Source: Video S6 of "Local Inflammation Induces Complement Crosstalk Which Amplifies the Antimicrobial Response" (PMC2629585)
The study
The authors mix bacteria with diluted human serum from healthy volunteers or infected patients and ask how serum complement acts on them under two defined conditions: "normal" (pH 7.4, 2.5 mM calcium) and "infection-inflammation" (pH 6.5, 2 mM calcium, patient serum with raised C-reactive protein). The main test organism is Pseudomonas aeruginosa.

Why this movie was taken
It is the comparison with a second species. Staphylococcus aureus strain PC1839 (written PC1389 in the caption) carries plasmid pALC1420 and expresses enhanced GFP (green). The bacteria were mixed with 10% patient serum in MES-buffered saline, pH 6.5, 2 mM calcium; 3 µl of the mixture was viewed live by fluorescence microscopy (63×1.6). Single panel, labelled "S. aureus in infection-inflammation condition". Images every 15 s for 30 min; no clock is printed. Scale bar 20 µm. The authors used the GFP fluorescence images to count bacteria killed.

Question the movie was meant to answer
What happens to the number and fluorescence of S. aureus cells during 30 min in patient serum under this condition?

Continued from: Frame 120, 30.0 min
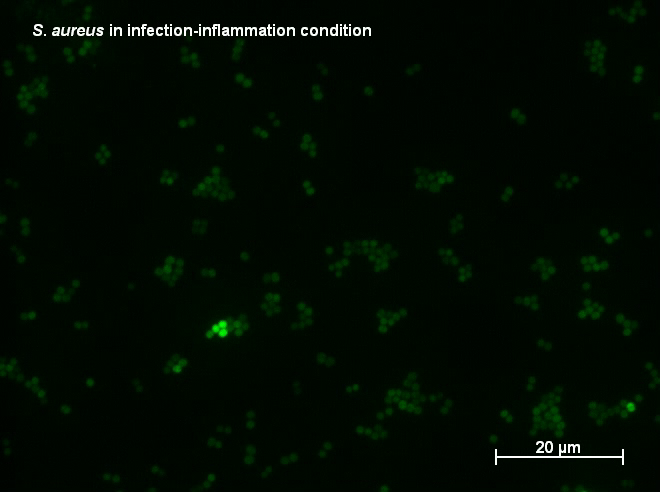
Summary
*S. aureus* cocci hold plasmid-made GFP inside a membrane and thick peptidoglycan wall. In other work, Gram-positive bacteria resist killing by C5b-9, probably because the peptidoglycan keeps it from the membrane (PMC9402229); here neither C3b nor C5b-9 is labelled. At 0.0 min the cocci lie as singles, pairs, tetrads and clusters, filled with GFP. Refocusing shortly before 8.1 min resolves individual cells in the clusters, and none looks emptied. At 10.3 and 16.1 min the same groups persist, with no visible lysis, division, dispersal or recruitment. The GFP signal of a typical coccus falls to about 78% at 8.3 min, 64% at 16.1 min and 55% at 30.0 min, fastest at first. The fade is smooth but unequal: most cells end between about 40% and 80% of their start, while the few brightest hardly fade. Bleaching probably explains most of it, though cytoplasmic acidification or slow leakage in some cells is not excluded. The wall probably protects the membrane, but the movie does not test this.

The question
The number of visible cocci stays constant for 30 min in acidic patient serum, while fluorescence in a typical cell falls by about 45%. About 290 cocci can be matched from 0.0 to 30.0 min, down to the dimmest pair, and none abruptly loses its GFP. The movie therefore answers clearly for cell number: there is no detectable lytic killing. The contrast is strong, because in the companion movie under the same named condition most *P. aeruginosa* cells fade out of sight by 30 min. In the companion movies with buffer alone or heat-inactivated patient serum, *P. aeruginosa* persists but dims by roughly 40–60%, so a fade of this size does not need active complement. Whether serum harms *S. aureus* is answered only partly: retained GFP does not prove viability, and no serum-free control is shown for this species.

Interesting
1. Neighbouring cocci fade at different rates. The tetrad below the triangular cluster begins about as bright as most cells and ends near 40%, while within that cluster final values range from about 34% to 64%. Touching cells tend to fade alike, which may reflect shared ancestry, local conditions or overlapping light. I am confident of the divergence, which continues after refocusing, and unsure whether pH, slow leakage or unequal bleaching causes it. Test it with a pH-insensitive reporter, propidium iodide and heat-inactivated serum under the same illumination.

2. A few cocci start far brighter than their attached neighbours and barely fade, including one that is not near the display limit. Plasmid copy number or promoter activity may explain the starting difference, but not obviously the resistance to fading, which could mean a different internal pH or GFP state. The observation is certain; its cause is a guess. Compare a chromosomal reporter with single-cell plasmid counts and pH imaging.

3. No coccus visibly divides or separates. Dilute serum in mildly acidic buffer may hold the cells non-growing, which could affect their susceptibility. I am fairly sure there is no obvious division, but 30 min is short. Test longer imaging with wall-synthesis labels, richer medium and colony counts.

